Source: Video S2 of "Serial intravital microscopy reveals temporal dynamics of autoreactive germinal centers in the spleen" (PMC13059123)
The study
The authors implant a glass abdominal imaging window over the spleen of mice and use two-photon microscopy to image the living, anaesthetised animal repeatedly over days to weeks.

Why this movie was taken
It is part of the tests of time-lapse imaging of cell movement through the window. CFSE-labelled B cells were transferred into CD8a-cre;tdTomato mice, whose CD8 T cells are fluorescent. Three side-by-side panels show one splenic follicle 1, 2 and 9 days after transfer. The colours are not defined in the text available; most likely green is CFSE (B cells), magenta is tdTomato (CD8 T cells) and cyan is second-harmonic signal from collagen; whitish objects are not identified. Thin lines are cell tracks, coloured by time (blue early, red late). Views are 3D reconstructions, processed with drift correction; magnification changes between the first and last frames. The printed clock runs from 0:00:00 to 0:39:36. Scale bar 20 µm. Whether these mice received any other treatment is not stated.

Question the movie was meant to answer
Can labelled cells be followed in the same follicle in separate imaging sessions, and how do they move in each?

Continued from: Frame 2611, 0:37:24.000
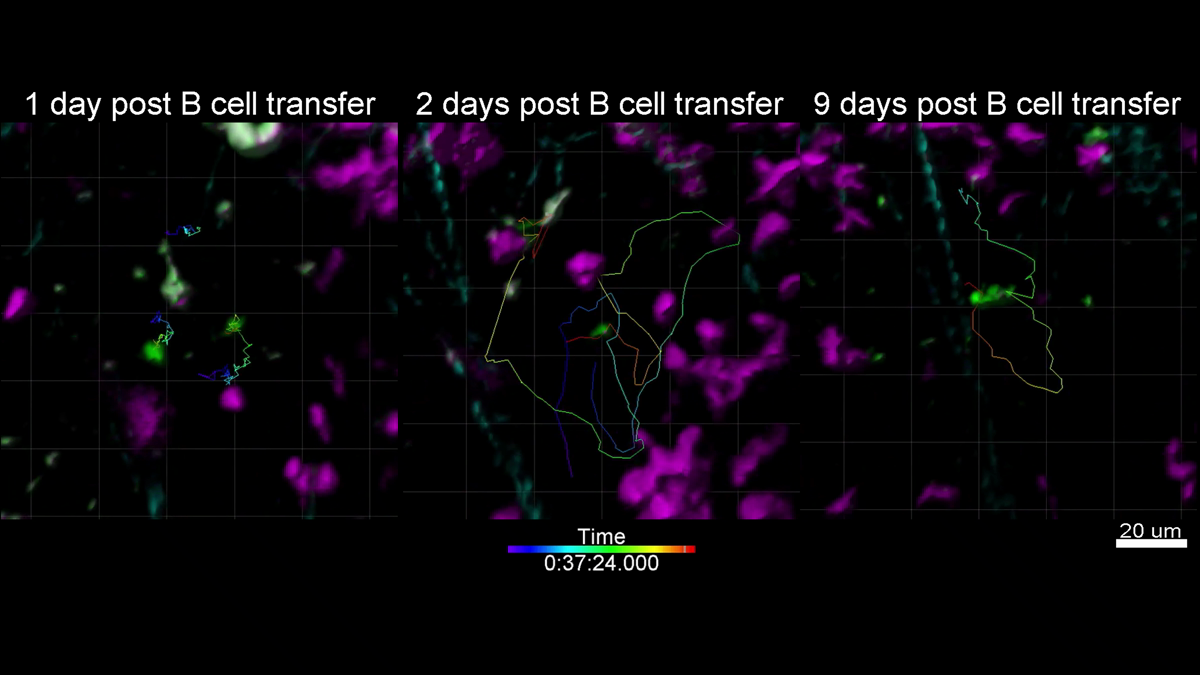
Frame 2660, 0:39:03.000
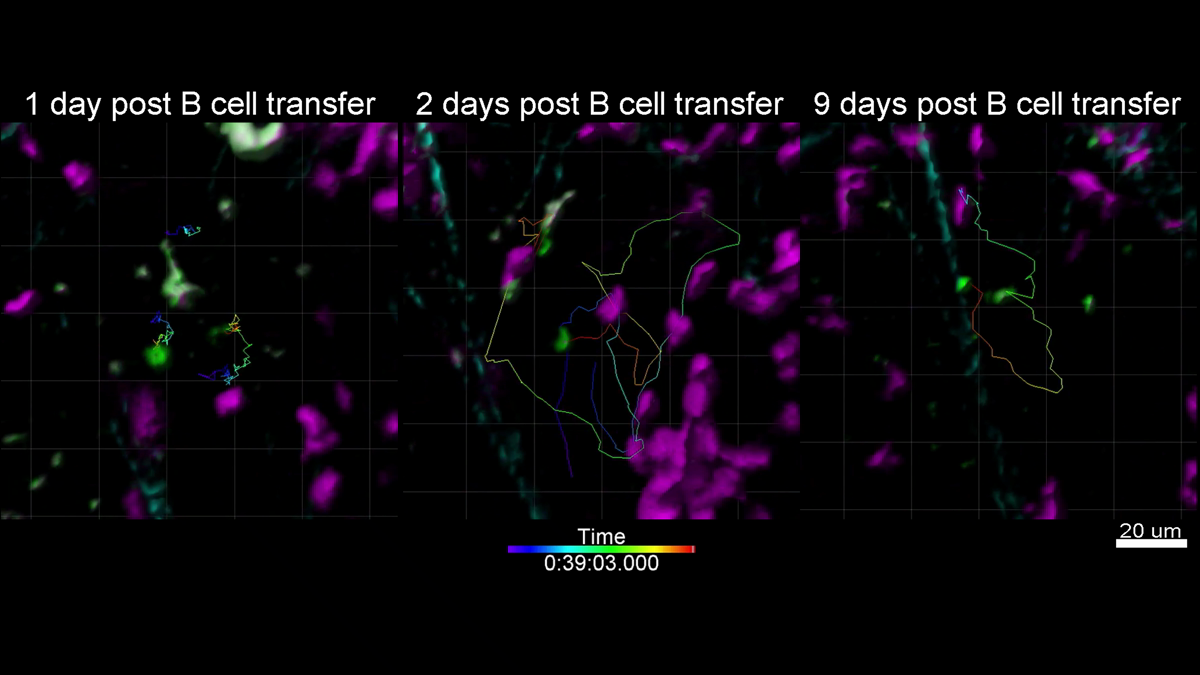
On day 2 the second probable donor B cell keeps crawling into the follicle, now more evenly, covering about 11 µm (near 7 µm/min). It brightens and rounds up by 38.5 minutes, then stretches into a crescent without stopping. It ends beside a path drawn early in the session, so donor B cells search the same ground again, as expected of scanning.

A CD8 T cell in the interior crosses this B cell's freshly vacated path, covering roughly 13 µm yet staying some 15 µm or more away, which favours independent patrols. Border T cells draw out into a column, with some depth change likely as collagen sharpens. Near the pale object, a CD8 T cell ends up between two CFSE signals; contact is unresolved.

On day 9, the merged B cells separate between 38 and 38.5 minutes, the mobile one moving about 5 µm to the collagen. Any contact therefore lasted only a minute or two. On day 1, the left B cell stays put while the right one flattens and dims.

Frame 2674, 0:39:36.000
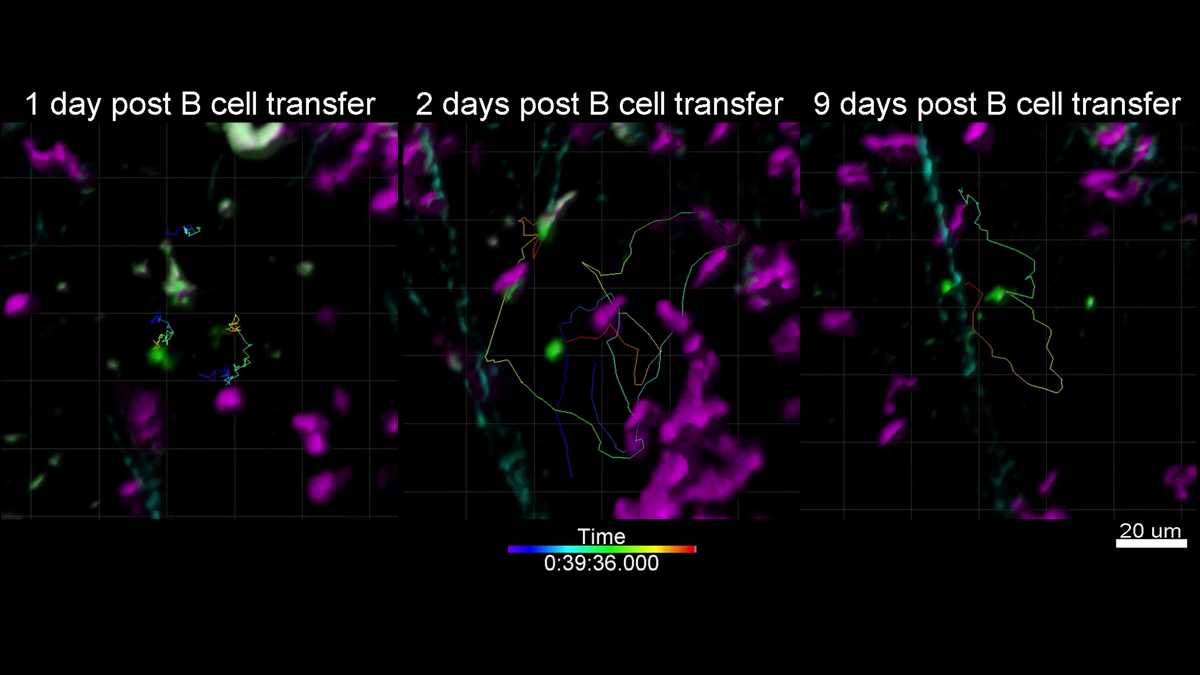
On day 2 the second probable donor B cell is still scanning as the session ends, finishing another amoeboid step. It moves about 4 µm in half a minute (near 7 µm/min) and draws its crescent shape into a round, bright body, consistent with rear contraction. Near the pale object, the other CFSE signal shifts about 4 µm and brightens against it, though overlap in projection does not prove contact.

Border CD8 T cells link into a nearly continuous strand reaching toward the interior. Some elongate, suggesting crawling, but collagen sharpens at the same time, so a depth shift probably exaggerates the change.

On day 9 the mobile B cell moves about 4–5 µm onto the collagen, while its neighbour stays put and rounds up. On day 1 the B cells barely shift.

The follicle was found again on each day and cells could be followed within sessions, but nothing here identifies the same individual B cell between days.

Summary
In the spleen, B cells search follicles by amoeboid crawling, known from other work to be guided by CXCL13, while T cells mostly occupy neighbouring zones. Here probable CD8 T cells largely surround a sparse region, presumably the follicle, on all three days. On day 1, the few CFSE-bright probable B cells stay within about 20 µm, and some fade from view. On day 2, one runs inward at 8–9 µm/min (0–4.4 min), returns to the T-cell border by about 18 min, crosses the follicle again by 19–28 min, then fades near 30 min. Another follows the T-cell edge, leaves it by about 22 min, turns back after 29 min, and re-enters from 35 min to the end. A third, beside small pale objects, is visible from about 25–26 min. The two long-followed cells alternate pauses, elongation and fast runs. On day 9, a mobile B cell appears beside the collagen near 12 min, passes a stationary one (22–26 min), turns back near 31 min, overlaps the same neighbour around 37 min, and reaches the collagen by 39 min. CD8 T cells appear in the day 2 interior, notably at 20–28 and after 35 min. However, collagen signal and CD8 T-cell area roughly double or more across the day 2 and day 9 sessions but hardly change in T-cell area on day 1, so a shift in depth or image clarity probably exaggerates this entry.

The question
The movie answers this partly. The recurring forked collagen in the opening overview supports return to the same follicle on days 1, 2 and 9. Close-up frames at 0, 25:18, 32:27 and 39:36 show cells that can be followed within sessions: local wandering on day 1, wide looping searches on day 2, and one travelling past one stationary cell on day 9. Speeds depend on the scale bar: the overview's bar makes lymphocytes only about 5 µm wide, so the close-up's values are probably right. Some tracks remain insecure because cells fade, probably through depth. One day 2 track almost certainly joins two cells near 30 min, since both are visible at once and the jump would need about 45 µm/min. Nothing identifies the same individual cell between days. With so few cells, the day-to-day differences cannot be attributed to time after transfer.

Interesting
1. On day 9, one B cell travels while a neighbour stays put. The stationary signal could be a B cell held by stromal contact, a dying cell, or CFSE debris inside a phagocyte. The difference is clear; its cause is not. Viability dyes and macrophage or follicular dendritic cell labels could distinguish these.

2. Day 2 B cells reach the T-cell border, then turn inward (about 18–22 and 32–35 min). This could reflect chemokine sensing, crowding or random turning. The turns are clear; guidance is a guess. Many 3D tracks could be compared with random-walk models, then repeated with CXCR5 or CCR7 blocked or deleted.

3. Probable CD8 T cells cross the day 2 follicle interior, one at about 9 µm/min (23–25 min), somewhat above the roughly 7 µm/min mean reported for T cells in splenic white pulp (PMC13721799). They may be patrolling, perhaps as CXCR5-positive cells, or passing above or below the follicle. Movement is moderately certain; follicular entry is less so. Depth-resolved imaging with a follicular stroma marker and CXCR5 staining would test this.

